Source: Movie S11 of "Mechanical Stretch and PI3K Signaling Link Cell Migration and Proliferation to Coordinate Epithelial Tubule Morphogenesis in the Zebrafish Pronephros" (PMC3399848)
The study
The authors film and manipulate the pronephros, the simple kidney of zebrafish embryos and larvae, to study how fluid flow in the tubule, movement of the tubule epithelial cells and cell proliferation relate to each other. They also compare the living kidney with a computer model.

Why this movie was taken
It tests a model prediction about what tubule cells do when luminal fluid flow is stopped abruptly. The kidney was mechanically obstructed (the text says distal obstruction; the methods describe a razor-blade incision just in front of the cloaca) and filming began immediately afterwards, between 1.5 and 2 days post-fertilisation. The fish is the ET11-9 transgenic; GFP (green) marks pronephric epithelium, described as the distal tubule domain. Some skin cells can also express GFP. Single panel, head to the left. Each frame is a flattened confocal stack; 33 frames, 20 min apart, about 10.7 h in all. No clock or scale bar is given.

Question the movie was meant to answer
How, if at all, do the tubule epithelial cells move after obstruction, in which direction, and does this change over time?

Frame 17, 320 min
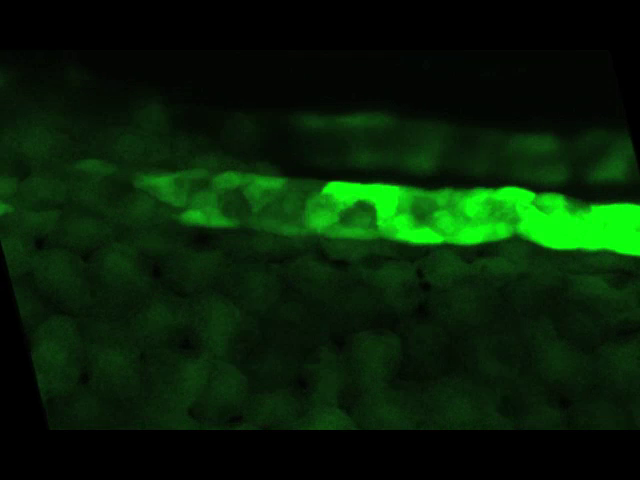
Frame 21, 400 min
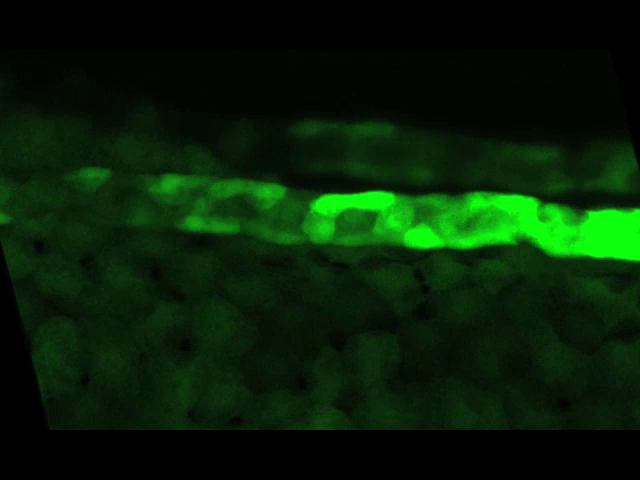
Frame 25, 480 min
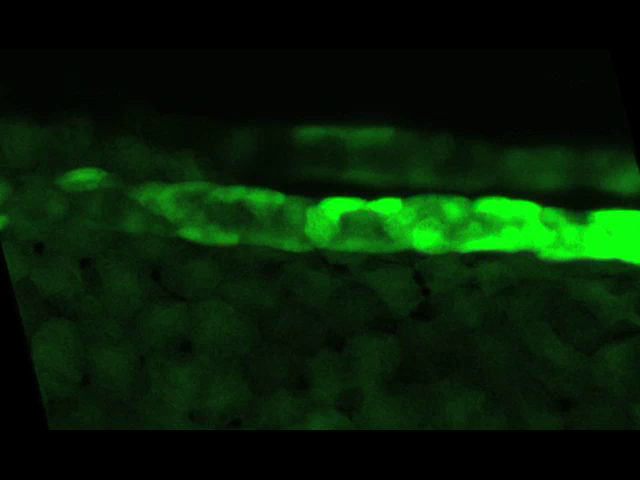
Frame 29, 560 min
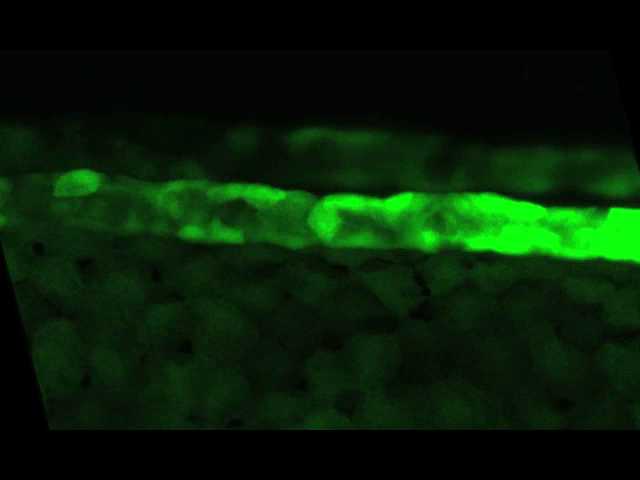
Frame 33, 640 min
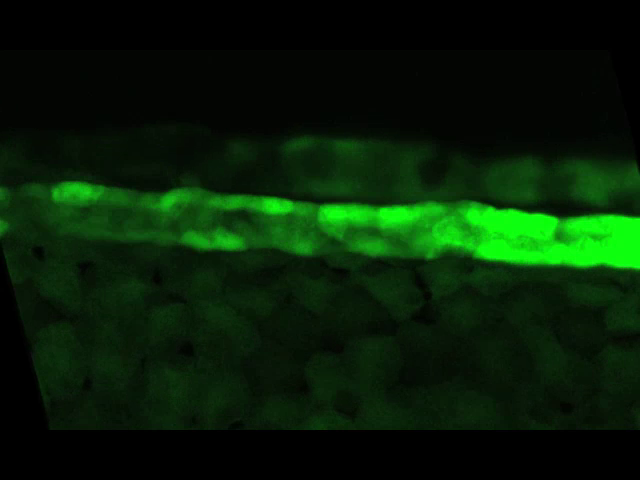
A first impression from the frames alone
The two tubules reverse their coupling and move in opposite directions. Frames: after sharing direction, onset and stall, the opposite band drifts headward from about 480 min, at roughly a third of its earlier tailward speed. The focused tubule's strong tail portion creeps tailward, most clearly after 540 min, while skin stays fixed. Inference: a common pull cannot produce this. One tubule may have regained outflow or normal migration while the other stayed blocked or kept repairing, which would make one fish an internal comparison. Twisting of deep tissue is a less interesting alternative.

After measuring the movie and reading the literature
Left and right kidney tubules drift apart late
In one fish, about eight hours after filming of the cut kidney began, the far-side tubule slid back toward the head while the rear part of the near-side tubule crept toward the tail; why the two sides parted was not tested.

What cannot be tested here comes first: the movie has no dye, does not show the cut, and offers no deep landmark for body bending. Motion can be measured; its cause cannot.

The zebrafish embryo has two kidney tubules. A bright near one and a blurred band above it, very likely the opposite tubule, are both in view. From the start of filming after the cut both slid tailward for about five hours, then stalled. In the last 160 minutes they parted. In non-overlapping windows the far band moved headward in 5 of 5 accepted windows in the first half of this period and 6 of 6 in the second. The near tubule's rear part moved tailward in 6 of 6 over the whole period, but its head part, 4 of 4 windows, was still or moved headward. Skin stayed near zero (97 windows, median -0.3 pixels). So the divergence is real in this one fish, but the near tubule is stretching, and its tailward creep is weak until the last 80 minutes.

The same tracker finds opposite motion in Movie S10, where the authors report it: the upper tubule went about 14 pixels tailward while the lower went 9 headward in frames 1-4, and later both went headward (Figure 4 I,J). In Movie S3, both tubules go headward in nearly all windows through frame 35, so a far-near difference in direction is not built into the view. In Movie S12, a washout fish with no reported cut, both sides run tailward and then turn headward, far side first, about one to two hours apart. The early part of that turn rests on one of three windows, and the near side is mostly still rather than moving backward.

I favour separate timing of recovery in the two tubules, at about 55%. S11 would then have ended before its near side turned. Earlier outflow on the far side would fit the authors' account of S10, but is inference. Two rivals stay open at about 20% each: a continued pull toward the wound on the near side, since epithelium migrates into an injury gap, and sideways bending. Displacement along the near tubule rises tailward and along the far one becomes more negative, as bending would give; unstrained skin speaks against it but does not settle it. Roll is unlikely, because both tubules drop equally.

The nearest known result is the source paper itself, which shows opposite motion in S10 but, in the parts read, says nothing of the second tubule in S11. What is left is a second example, in a cut fish, and a hint of side-specific timing. The value is modest until more fish are filmed for longer.

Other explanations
1. Near end still pulled or repairing toward the wound while the far side is free (20%). For: near displacement is largest at the tail end; kidney epithelium migrates toward a gap after ablation. Against or untested: cut outside the view.
2. Slow sideways bending or shear of deep tissue (20%). For: near displacement rises along x (-8 to +17.5 px; slopes +0.035 and +0.020) while the far one becomes more negative (slope -0.058), as a bending beam gives. Against: skin slope -0.0003; far strain exceeds near. Cannot be excluded: tubules slide under skin and no muscle landmark is visible.
3. Simple roll (2%). Both shift ventrally alike (7.5 and 7.2 px), where roll predicts opposite signs.
4. Band not a tubule, or focus change (3%). It is a double-walled tube with separate marks that move together, like the far tubule in S10, S12 and S3.

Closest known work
PMC3399848 (opened; source, nearest): same - two tubules of one fish moving oppositely, ascribed to obstruction of one (Fig. 4 I,J, S10). Differs - proximal ET33d10 tubule, 3.5-4 dpf, spontaneous obstruction. Left as new: the late divergence in the cut fish S11 after a shared backward run, and unequal turning times in S12.
PMC4092191 (opened, passages): collective migration to an ablation gap; proliferation only in the injured tubule, contralateral compared. Differs - no left-right comparison of migration direction found.
PMC5069491 (opened, passages): one-sided laser severing, contralateral control; distal segment pulls the tubule caudally before 24 hpf. Differs - earlier stage, no later reversal.
PMC9322613 (opened, passages): migration after injury; no contralateral comparison found.
Vasilyev 2009 (PMC2613420, id recalled): not in the open collection, not checked.

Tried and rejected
Whole-strip 4-frame correlation failed in the fast early phase (range too small); replaced by frame-to-frame patches. First S12 patch tracking mixed saturated regions; replaced by straightened kymographs; S12 values after about frame 30 are unreliable. Overlapping patches overstated the count, so non-overlapping windows were added. Bending could not be tested: the area above the tubules is almost empty. The reader's 'a common pull cannot produce this' holds for one rigid pull, not for bending or separate pulls. 'Reverse their coupling' is too strong: only the rear part of the near tubule opposes the far one.

